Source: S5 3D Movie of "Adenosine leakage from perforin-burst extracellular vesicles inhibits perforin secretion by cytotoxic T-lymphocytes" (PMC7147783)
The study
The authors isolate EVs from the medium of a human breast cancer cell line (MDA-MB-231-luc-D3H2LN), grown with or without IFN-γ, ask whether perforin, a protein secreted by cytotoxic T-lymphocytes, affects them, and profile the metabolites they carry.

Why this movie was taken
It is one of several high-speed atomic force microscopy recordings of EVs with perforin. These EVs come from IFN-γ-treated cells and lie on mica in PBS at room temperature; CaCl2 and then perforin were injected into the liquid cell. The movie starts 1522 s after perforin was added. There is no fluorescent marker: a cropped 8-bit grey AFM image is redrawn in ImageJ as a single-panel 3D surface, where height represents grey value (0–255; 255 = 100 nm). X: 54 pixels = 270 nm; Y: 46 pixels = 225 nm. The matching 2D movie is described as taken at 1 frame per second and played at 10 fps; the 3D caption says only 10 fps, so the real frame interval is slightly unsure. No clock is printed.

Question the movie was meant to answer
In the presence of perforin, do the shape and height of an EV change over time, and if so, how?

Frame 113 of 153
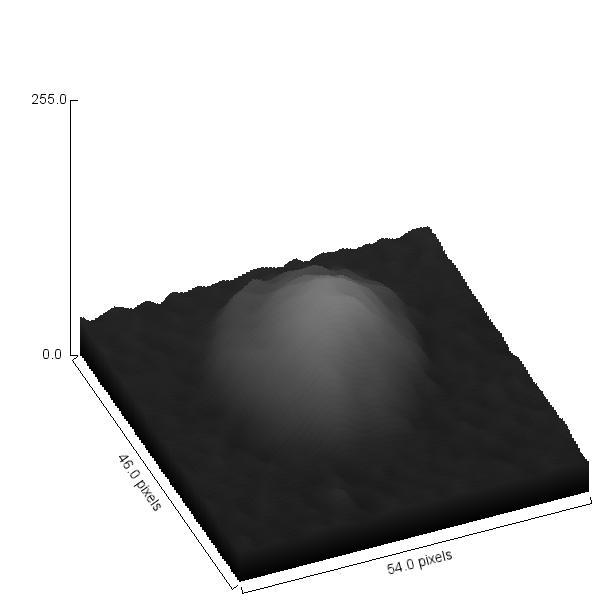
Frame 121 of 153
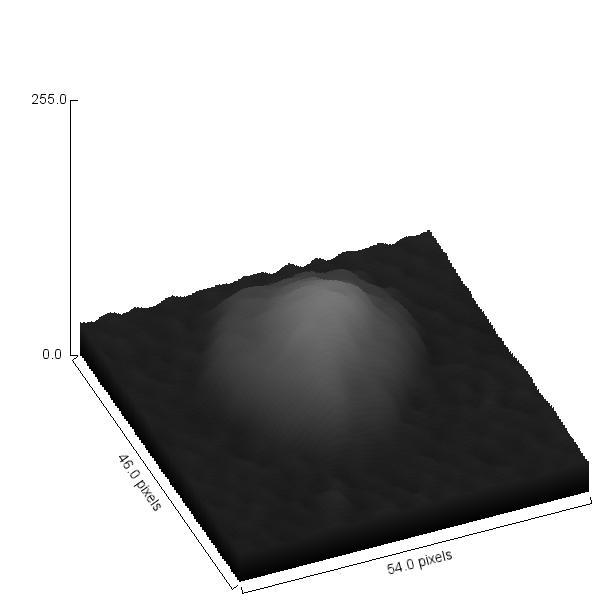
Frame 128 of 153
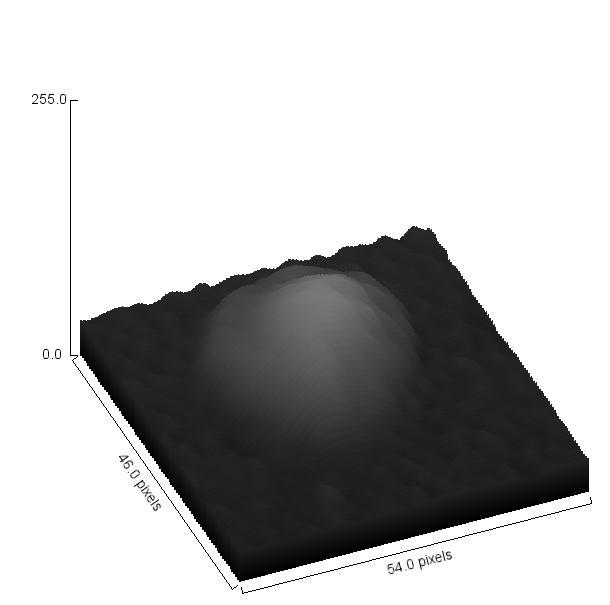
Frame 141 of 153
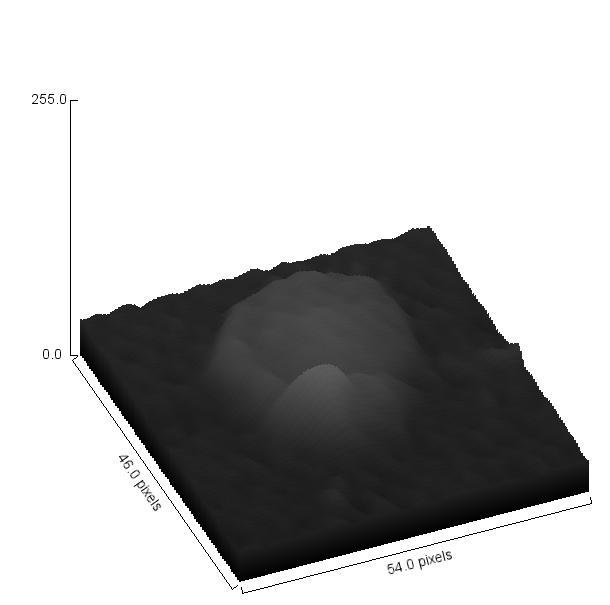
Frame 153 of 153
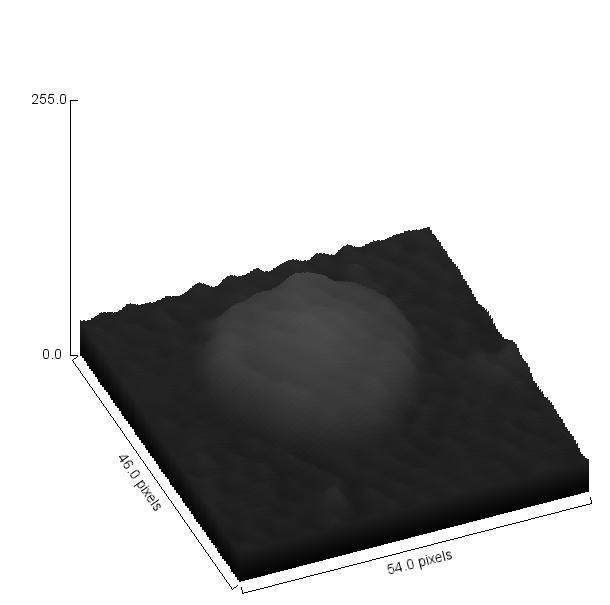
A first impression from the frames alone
A compact body appears at the same scan line as the collapse, suggesting that something solid or resealed left the vesicle. This crop cannot show the body. My notes on the uncropped recording describe an object nearly 30 nm high on previously bare mica, at the same scan line as the collapse, with about 70% of the lost apparent volume. Escaping fluid alone would leave no such object. By inference it is a dense core, an inner vesicle or a torn-off resealed piece. An inner vesicle or fission would be an unusual outcome for a vesicle exposed to a pore-forming protein. Tip transport or chance landing remains possible.

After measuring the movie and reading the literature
Bursting vesicle's lost top reappears as nearby lump
In one of six vesicle collapses seen in these recordings, the top of the vesicle vanished between two neighbouring scan lines and a compact lump of similar apparent volume appeared 0.4 micrometres away along the scanning direction, perhaps carried there by the microscope tip, while a 14 nm thick remnant stayed behind.

Cause is untested: no image shows the piece moving, and no perforin-free recording of this preparation exists. What is seen is one event, 1 of 6 collapses and 0 of 3 independent other recordings.

The 3D crop cannot show the body, but S5 Movie, the wide view, does. A vesicle lowers from about 52 to 38 nm over 140 frames while mica 0.4 um to its right stays bare. In frame 141 the vesicle loses its top between two neighbouring scan lines; a body about 33 nm high and a faint deposit between the two sites appear at the same line. The body is still there three frames later, when the file ends.

The body has 84-96% of the lost apparent volume, or 78-89% after modelled tip correction. This match is weaker than it looks. At frame 42, debris of another burst vesicle gathered into a compact spot that gained 2.8 times the volume lost nearby. Apparent volume is therefore not conserved, and a compact spot need not be an inner vesicle or a solid. Origin from this vesicle still rests on timing, deposit and the long-bare site.

The remnant is the clearest difference. None of its 389 inner pixels lies below 6 nm. The same test finds a film of about 3-4.5 nm over 36-100% of the footprint in all four other collapses tested. By inference, something was removed from a flatter, thicker object; whether the remnant is closed is unknown.

The tip is the likeliest carrier: the displacement lies along the fast-scan axis, the deposit lies between the sites, and the authors report AFM-dependent destruction. Against this, the tip crossed the vesicle for 140 frames without moving it, and a model of tip-driven rigid particles predicts motion across the fast axis. The split scan line itself does not prove a tip effect.

The piece may be a stacked or nested vesicle, torn or gathered membrane, or a dense core. Nested EVs are known from cryo-EM of glioblastoma cells, not shown here.

S2 Fig B shows the spot unmarked and its 3D row crops it out; S3 Fig gives only mean diameters. The text calls this a burst, and the letter to reviewers includes S5 among measured holes, although I find no opening to a thin film. Tip transport is known in general; what is left as new is this single transfer and its thick remnant. It is a caution against counting this event as simple perforin emptying.

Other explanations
Expulsion or fission without the tip (perforin or internal pressure): explains body and remnant, does not predict the x direction or the deposit; 0.2.
Ordinary burst debris swept sideways: supported by the frame 42 gathering of debris, but that was local, and this vesicle left no thin film; included within torn membrane above.
Chance landing: the same-row timing, deposit and bare site for 140 frames speak against it; the volume match is weaker evidence than it looks; 0.05.
Drift of a nearby body: site empty until frame 141; excluded within this field.
Splice or image jump: both states lie in one frame and neighbouring specks stay put; very unlikely.
Tip change: other objects look unchanged by eye, not measured; unlikely.
Fluid loss only: cannot make the body.

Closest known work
PMC7147783 (source, opened in passages): same event, called shrinkage then burst; transfer not described.
PMC3045926 (opened, passages): nearest for the mechanism; an AFM tip in tapping mode detaches and moves particles along paths set by the scan pattern. Differs: rigid particles, and predicted motion across the fast axis for dense lines.
PMC13257892 (opened, passages): nearest for the piece; cryo-EM of glioblastoma EVs shows double, multilayered and eccentric vesicles and dense cargo. Differs: other cells, static, no perforin.
PMC7396484, PMC7822188, PMC7414114, PMC9865450: abstracts only, AFM of EVs or toxin shedding; no such event in the abstracts.
Left as new: one recorded transfer of a compact piece from a perforin-exposed EV, with a 14 nm remnant.

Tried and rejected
Volume match as proof of identity: downgraded, because compaction of debris at frame 42 gained 2.8 times what nearby debris lost. Statement that debris always stays in place: withdrawn. First attempt to measure film thickness failed with a shared background; repeated with local backgrounds, it found film in the 4 other collapses tested; the second S2 burst was not tested. Tip broadening as the whole cause of the volume: not supported. Dark half-line in row 27 of frame 141: real in the pixels, but compression could contribute, so not used. S4 as a repeat: rejected, same frames. Automatic arrival counts in S1-S3: not relied on. Movies requested before opening failed.

